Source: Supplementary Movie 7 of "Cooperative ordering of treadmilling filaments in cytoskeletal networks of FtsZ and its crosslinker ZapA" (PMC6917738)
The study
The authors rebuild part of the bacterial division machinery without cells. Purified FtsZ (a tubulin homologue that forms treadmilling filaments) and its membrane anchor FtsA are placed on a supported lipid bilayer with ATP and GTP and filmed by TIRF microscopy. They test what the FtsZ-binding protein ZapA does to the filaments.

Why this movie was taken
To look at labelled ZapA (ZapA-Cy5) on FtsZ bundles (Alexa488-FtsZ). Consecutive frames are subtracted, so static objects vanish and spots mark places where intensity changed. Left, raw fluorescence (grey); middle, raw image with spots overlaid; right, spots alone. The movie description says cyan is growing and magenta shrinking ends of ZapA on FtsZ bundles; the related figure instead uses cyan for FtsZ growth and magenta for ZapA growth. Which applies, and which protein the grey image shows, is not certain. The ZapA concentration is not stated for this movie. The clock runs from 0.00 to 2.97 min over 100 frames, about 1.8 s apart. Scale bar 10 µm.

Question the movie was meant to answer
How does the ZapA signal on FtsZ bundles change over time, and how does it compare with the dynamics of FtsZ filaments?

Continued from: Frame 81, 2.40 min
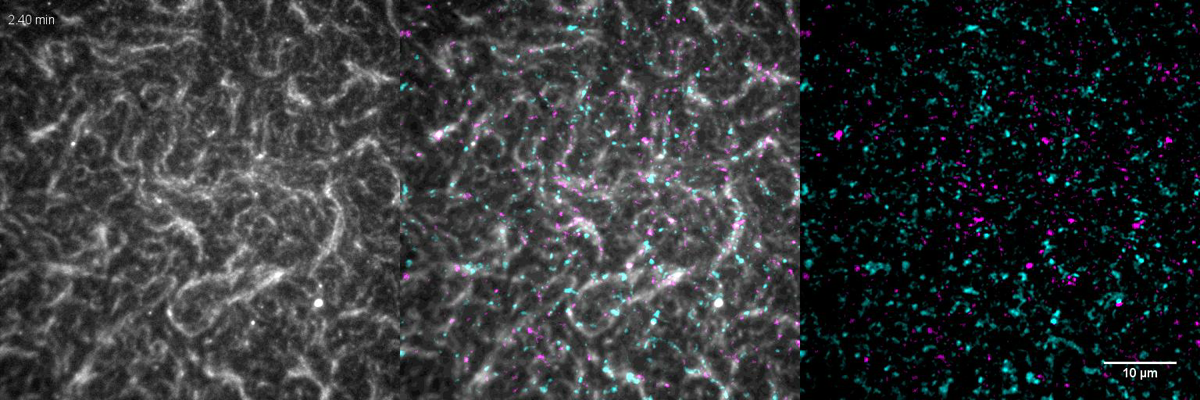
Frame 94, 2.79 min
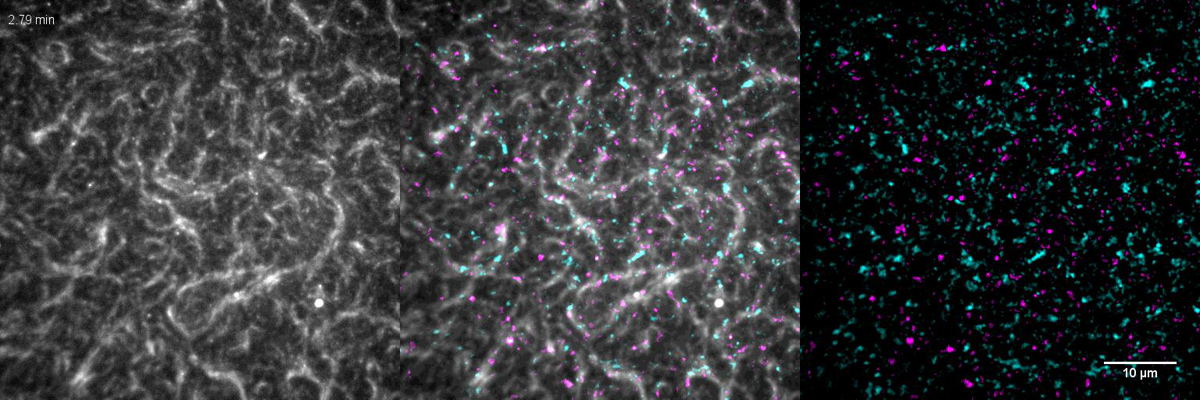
The arc and hairpin are still exchanging ZapA while the arc is thinned and smoothed rather than dismantled. Loss spots line the arc at about 2.58 min and its midsection dims by about 8%; gain spots return at about 2.73 min without restoring it. By 2.79 min the broad arc is a slimmer, more even strand, and its lower end runs more clearly into the hairpin. Filaments have probably left or packed together there, with ZapA cross-linking a possible cause.

On the hairpin, a compact gain patch at about 2.58 min precedes a bright point in the ZapA signal at the same place by about 2.67 min. The point could be a landed aggregate or a local filament overlap. The short oblique bundle peaks at about 2.52 min, then carries loss spots and thins, and a small ring near the upper left becomes clearer.

The second particle fades out by about 2.58 min under a loss spot. It probably detached or came apart, because the first particle, exposed to the same light, stays bright.

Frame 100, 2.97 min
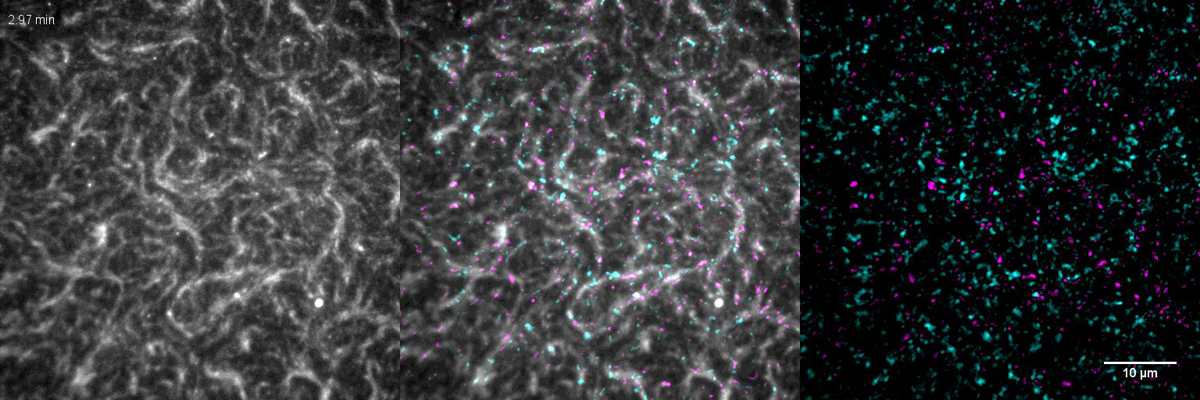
The hairpin is losing ZapA again as the movie ends, while its path and the arc feeding into it survive. Loss spots form a continuous patch along the hairpin's far segment at about 2.88-2.91 min and disperse by 2.94 min. That segment then looks more even and about 12% dimmer, although one bright point remains on the strand. Overlapping filaments, ZapA alone, or both could be leaving. The bundle left of the arc's interior dims too and becomes a smoother, longer strand, probably by filament realignment, and the small loop again reads as a ring.

Over the movie, local ZapA signal changed within seconds while many bundle paths lasted for minutes, and others faded or re-formed. Individual spots trace no obvious path, but averaged over all bundles the changes do travel: they advance along bundles by about 1.1 µm in 14 s and 1.25 µm in 18 s, roughly 60-75 nm/s, with no comparable movement across them. FtsZ in the companion movie of this field advances at about the same speed. That is what ZapA exchanging on treadmilling filaments should look like.

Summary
FtsA holds FtsZ filaments on the bilayer. From other work, FtsZ treadmills by adding subunits at one end and losing them at the other, while ZapA cross-links filaments into bundles. The grey signal is ZapA, since it matches the ZapA-Cy5 channel of the companion two-colour movie of the same field. The scarcer spots mark ZapA gain and the more numerous ones loss, opposite to the movie description. At 0.00 min the network was already assembled. A focus change at about 0.06-0.15 min sharpened it, and focus was nearly steady afterwards. Over seconds, ZapA was gained and lost at scattered sites, and patches of change moved between bundles whose paths held.

From about 1.4 min the network was also remodelled. The small loop opened by 1.74 min and closed again; the link to the arc's upper bend dimmed by 1.74 min and reappeared by 2.40 min. The central junction brightened to 0.63 min, then dimmed in steps. The arc's broad lower limb became a narrow hairpin, and by 2.97 min the arc was slimmer and smoother. The arc survived throughout, probably because many overlapping filaments renew it piecemeal. Two particles landed; the second, visible from about 1.86 min, was gone by about 2.58 min.

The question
Largely, with the companion movies. ZapA signal changes locally within seconds, while bundle paths last for minutes: the arc is recognisable at 0.00, 0.51, 1.05, 1.74 and 2.97 min, yet the spots on it differ each time. Averaged over bundles, ZapA changes advance along them at roughly 60-75 nm/s, much as FtsZ does in the two-colour movie of this field (about 70-75 nm/s). Local ZapA and FtsZ changes also coincide without a detectable delay, with a correlation of about 0.25 over 9 s and 0.5 over 72 s.

This fits ZapA following treadmilling FtsZ by exchanging on it. In the companion bleaching movies, on their own clocks, ZapA recovers half its signal in about 1 s and FtsZ with ZapA in about 8 s; the bleached areas differ, so the ratio is approximate. Residence time of single ZapA molecules and the direction of travel in any one bundle are not read here, because each image blends about 9 s and filaments within a bundle may run both ways.

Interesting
Bundles rebuild along old paths. The hairpin (2.01-2.40 min), the small loop and the junction-to-arc link faded and returned in place. Surviving filaments may template regrowth; fairly sure of the return, since focus was steady, but not of the cause. Bleaching a short segment in two colours would show whether new ZapA and new FtsZ arrive together on filaments that remain.

Broad bundles become narrow. The lower limb is wide at 1.05 min and a slim-stranded hairpin by 2.97 min. ZapA may zip filaments together, or loose ones may leave; moderately sure of the narrowing, unsure of its cause. Varying ZapA concentration, or using the ZapA I83E mutant that forms only dimers in vitro (PMC7246612), while measuring bundle width and total fluorescence would separate these.

Loss spots outnumber gain spots throughout, yet after about 1.3 min total ZapA brightness is level and equally large falls and rises in signal are equally common. About 85% of the larger falls are marked but only about 40% of the larger rises, so the excess mostly reflects how spots were marked, not net ZapA loss; fairly sure. Marking both classes with one threshold would test this.

